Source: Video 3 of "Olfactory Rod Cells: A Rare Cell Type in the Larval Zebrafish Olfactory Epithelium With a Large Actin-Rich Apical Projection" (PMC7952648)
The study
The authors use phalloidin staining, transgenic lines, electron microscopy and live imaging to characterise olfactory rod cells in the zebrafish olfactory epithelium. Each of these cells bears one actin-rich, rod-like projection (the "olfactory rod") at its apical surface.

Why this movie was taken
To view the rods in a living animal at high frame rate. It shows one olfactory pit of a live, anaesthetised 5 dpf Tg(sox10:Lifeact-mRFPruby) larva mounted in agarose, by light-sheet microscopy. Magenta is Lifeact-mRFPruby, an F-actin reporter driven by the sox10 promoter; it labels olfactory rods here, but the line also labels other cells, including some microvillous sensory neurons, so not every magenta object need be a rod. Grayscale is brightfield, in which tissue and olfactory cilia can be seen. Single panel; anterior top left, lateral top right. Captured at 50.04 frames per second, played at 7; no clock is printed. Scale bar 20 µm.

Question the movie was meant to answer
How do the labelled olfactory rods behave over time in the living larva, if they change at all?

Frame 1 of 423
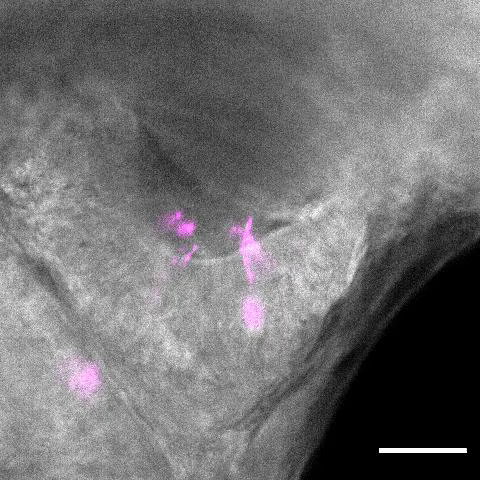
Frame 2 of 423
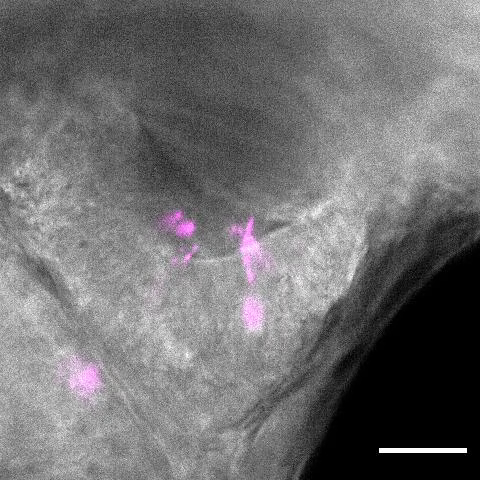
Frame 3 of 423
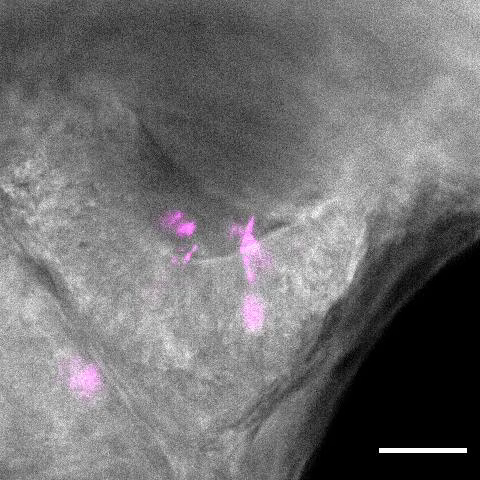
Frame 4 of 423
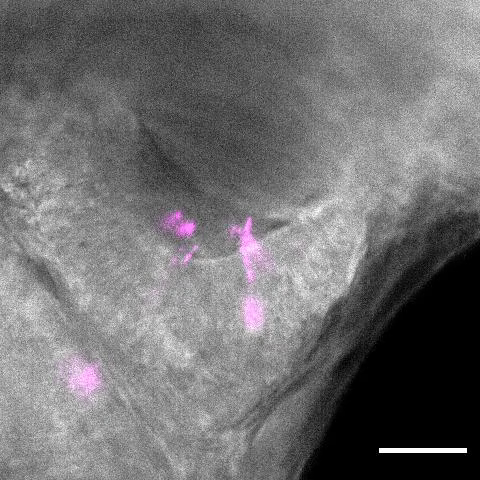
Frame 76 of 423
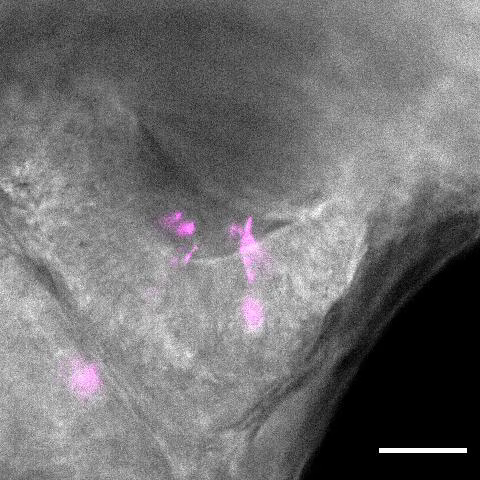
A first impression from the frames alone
The olfactory rod oscillates rapidly while the rest of its cell stays still. Frames: the outer shaft swings about once every three frames (apparent 17 Hz), regular part about 0.15-0.2 µm, while base, stalk and oval body do not share the rhythm. In the kymograph the tip edge is finely toothed for the whole movie and the bands below it are flat. Length and mean angle do not change. Knowledge: actin assembly is far too slow for such swings, and actin-based projections have no known ciliary-type motor. Inference: an existing actin bundle is being deflected and recovers elastically, so the rod is a moving element in the lumen and not a static post.

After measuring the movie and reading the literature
Beating cilia probably shake one nose actin rod
In a living zebrafish larva's nose, one actin rod sways about 17 times a second (as sampled) while the labelled parts below it stay still, next to fluid that flickers at the same rate and is probably beating cilia; the paper already reports the swaying and suggests cilia as the cause.

What could not be tested comes first: no movie here stops the cilia or shows a fixed larva, so the cause of the motion is inferred, and the high-speed evidence is one rod in one larva.

Olfactory rod cells in the larval zebrafish nose carry one long actin projection into the lumen. The first reader said that the clearest rod swings quickly while its cell stays still. That is right. Its outer shaft rocks sideways at an apparent 17.03 Hz, 46 times the spectral median against at most 17 in shuffled traces. The swing is about 0.14 µm and falls to noise at the epithelial surface; the stalk and oval body beneath show none, although the same motion injected into them is detected. It appears in separate colour channels and is not a three-frame codec cycle. Length and mean angle do not drift. A true rate near 33 Hz is possible. Of three other labelled objects that pass the injection control, none oscillates, and one of these looks rod-like, so the claim cannot be widened to all rods. In Movie 2, four of four measured projections have still bases and moving outer parts, without a measurable frequency.

The lumen to the right of the rod flickers at the same 17.03 Hz. Power in this band is 5.5 times background there and about background left of the rod and near the still objects. Within 2-5 µm the flicker is a travelling wave, and its phase pattern learned in one half of the movie predicts the other half with coherence 0.82 and 0.89, against null maxima of 0.47 and 0.51. In strictly unlabelled pixels slightly further away this test is borderline (0.61 against 0.61; 0.74 against 0.67), and beyond that it fails. Frequency changes in rod and flicker did not co-vary (r = 0.14). Local ciliary waves are known in this organ. I infer, at about 80%, that neighbouring motile cilia rock the rod. Elastic recovery is untested.

The main finding is already in the source paper. Its abstract, Results and this movie's caption say the rods oscillate; Fig. 4B shows zig-zags growing from a still base; the text suggests 'possibly as a result of ciliary beating' and says that rods did not move in fully agarose-mounted larvae. The authors call the rod flexible and a possible sensor of ciliary movement. What remains is modest: an apparent frequency, an amplitude, and close-range phase locking for one rod. Filming live ift88 mutants, or wild types with cilia arrested, above 100 fps would decide.

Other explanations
1. Noise, codec or channel-merge artefact (<2%): confined to the rod shaft and adjacent lumen, absent from other objects under injection, in separate channels, not at 1/3 cycle/frame. 2. Whole-tissue or stage vibration or heartbeat (<2%): stalk, body, far soma still. 3. The rod moves itself and drags nearby fluid (about 8%): no known ciliary-type motor for actin projections (established knowledge), flicker is a travelling wave, motion stops in agarose; but clear locking only near the rod keeps this open. 4. Remote oscillating flow rather than local cilia (about 8%): strong phase change over a few µm and no flicker left of the rod argue against it. 5. Rod's own brightfield image creates the nearby coherence: may contribute within about 3 µm, but cannot make a two-component wave if the rod rocks rigidly (inference), nor the flicker beyond it. 6. True rate 33 Hz, aliased: changes the number only.

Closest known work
Nearest: PMC7952648 (source, opened): the same oscillation in the same movie, with the same suggested cause. Left as new: only the numbers (apparent 17 Hz, about 0.14 µm) and the coherence with adjacent brightfield in one rod. PMC9940908 (opened): cilia in the larval zebrafish nose beat in local frequency patches with local coherence and metachronal waves, example pixels 24.5-25.9 Hz, slowing with viscosity; same kind of local wave, different rate, and no olfactory rod in the retrieved passages. PMC12416361 (opened): mentions olfactory rod cells by the multiciliated zone, no motion in retrieved passages. PMC10810531 (listing only): olfactory sensory cilia immotile, pointing to multiciliated cells as movers.

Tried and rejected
Codec period of 3: rejected. Whole-frame 1.77 Hz flicker, also in the black corner: non-biological in appearance, source not established, unrelated to the peak. Co-variation of windowed rod and patch frequency: not supported, r = 0.14 over 11 windows; the patch mixes 15.6-18 Hz. Held-out locking in magenta-free pixels: borderline; at 280-296 and at the upper right, not above null; controls sometimes exceed their null maximum (upper thin object 0.50 against 0.38 in one half and 0.12 against 0.56 in the other; body 0.41 against 0.39 in one half; epithelium tied at 0.38 in one half), so values below about 0.5 mean nothing. First far-soma box misplaced, corrected. 'All rods oscillate' dropped: the rod-like thin left object shows no rhythm.

